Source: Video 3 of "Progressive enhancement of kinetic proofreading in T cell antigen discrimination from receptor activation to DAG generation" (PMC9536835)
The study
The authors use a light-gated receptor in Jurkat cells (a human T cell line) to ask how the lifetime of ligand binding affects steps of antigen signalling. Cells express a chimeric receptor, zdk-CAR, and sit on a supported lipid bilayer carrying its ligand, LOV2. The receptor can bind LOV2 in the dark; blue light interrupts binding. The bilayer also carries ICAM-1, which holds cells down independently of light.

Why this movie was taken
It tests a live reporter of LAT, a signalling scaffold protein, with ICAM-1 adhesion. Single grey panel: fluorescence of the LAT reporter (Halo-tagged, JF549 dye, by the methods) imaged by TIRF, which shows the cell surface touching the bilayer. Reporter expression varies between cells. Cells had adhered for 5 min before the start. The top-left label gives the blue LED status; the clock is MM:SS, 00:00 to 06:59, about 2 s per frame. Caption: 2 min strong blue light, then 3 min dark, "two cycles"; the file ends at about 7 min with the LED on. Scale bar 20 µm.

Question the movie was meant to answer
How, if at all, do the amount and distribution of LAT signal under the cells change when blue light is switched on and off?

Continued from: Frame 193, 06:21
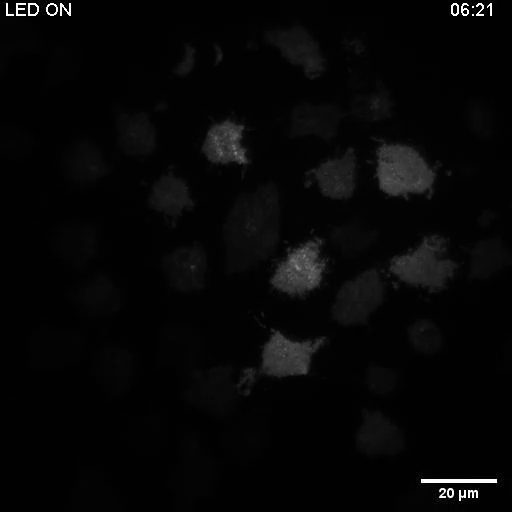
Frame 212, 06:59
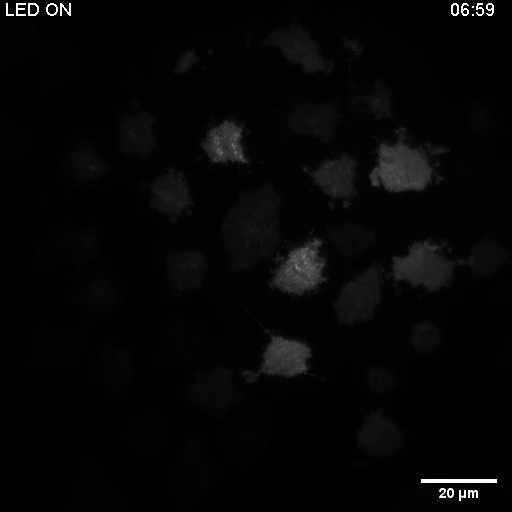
LAT ends the movie dispersed through the membrane, nearly 2 min into the second light phase, with no shared return of clusters. The dim punctate cell's clear spot fades in place between about 06:17 and 06:39, which fits a last small cluster dissolving better than a vesicle leaving abruptly. The lower ragged cell keeps its fine texture and central streak, so these residues probably reflect membrane shape. Together, the two light phases and intervening dark phase show reversible control of LAT distribution, probably through receptor-driven phosphorylation; the file contains no second dark phase.

Footprints end at about 64% of their starting area, so contact size as well as clustering depends on whether the receptor can bind. Cells still remodel on ICAM-1. The star-shaped cell withdraws its right process by 06:41, while its lower-left patch shrinks to a knob on a stalk, supporting this cell as its owner. The joined pair adds looped fringes and then a small left lobe by 06:59, whose LAT shows no clear clusters. The heart-shaped cell's ruffled lobe becomes a compact edge, and the polygonal cell pushes out a lower tuft. Actin-driven protrusion therefore continues after LAT clusters disperse, but without net spreading.

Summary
In these Jurkat cells, zdk-CAR binding to LOV2 sustains two things: LAT clustering and a wide contact. Blue light interrupts binding while ICAM-1 keeps the cells attached. LAT puncta held for about 10 s of light, halved by about 00:21 and reached a low plateau by about 00:40, leaving diffuse membrane LAT. Contacts shrank more slowly, to about 68% of their starting area by 02:00. After the LED went off (01:59–02:01), LAT stayed largely dispersed at 02:27. Puncta then returned in many cells from about 02:31, were half recovered near 03:00 and turned over site by site until 04:59, while contacts regained about 96% of their starting area. Light returned by 05:01: puncta halved by about 05:17 and most were gone by 05:30, and contacts shrank to about 64% by 06:59. Lobes and ruffles formed in both conditions, so local protrusion did not require visible LAT clusters. The fluorescence shows where LAT is. Phosphorylation, adaptor recruitment and phosphatase action are inferred from other T cell work.

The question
Light reversibly changes LAT's distribution: it is punctate when binding is permitted and mostly diffuse when it is interrupted. The movie answers this clearly. The frames at 00:00, 01:45, 03:23 and 06:59 show it, and 05:13 catches the second dispersal under way. Amount at the surface also changes reversibly. Averaged over 21 cells, summed LAT signal per cell fell to about 55% under light, returned to about 93% in the dark and ended near 48%, so bleaching alone cannot explain the fall. Most of this is lost contact area; diffuse LAT per area changes little in the brighter cells. TIRF cannot separate LAT leaving the membrane from membrane leaving the bilayer. Even the lower ragged cell becomes more even under light and patchy again in the dark, with a residual texture. The file contains two light phases, one complete dark phase and no no-switch control.

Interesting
1. Contacts shrink and re-expand with the light, in nearly all cells measured. Contraction lags cluster loss, with half-change at about 37 s versus 21 s, then 32 s versus 17 s after the light came on. Receptor signalling probably drives spreading beyond ICAM-1 adhesion; in other work ICAM-1 alone did not induce spreading [PMC6154019]. I am confident of the change, less so of the cause. Test: measure area with a membrane dye or interference reflection, with and without Lck inhibition.

2. Clusters vanish faster than they return: half-loss takes about 20 s, half-return about 60 s. In the companion LOV2 movie, ligand under cells halves within about 8 s of light and half recovers in about a minute of dark. Slow LOV2 reversion [PMC6488292] may therefore set the return, whereas LAT outlasts binding by roughly 10 s on the way out. These are different cells, so I am moderately sure. Test: the paper's Video 6 follows LOV2 and LAT together during loss; do the same during return, varying LOV2 recovery rate.

3. New lobes made under light show no puncta, but in the dark a tuft of the star-shaped cell carries a LAT spot from about 03:21, and the contact then spreads around this nearly fixed site. Clustering need not wait for mature contact when receptors can bind. I have low confidence, as one spot could be a vesicle or dense membrane. Test: co-image receptor, Grb2 and a vesicle marker.

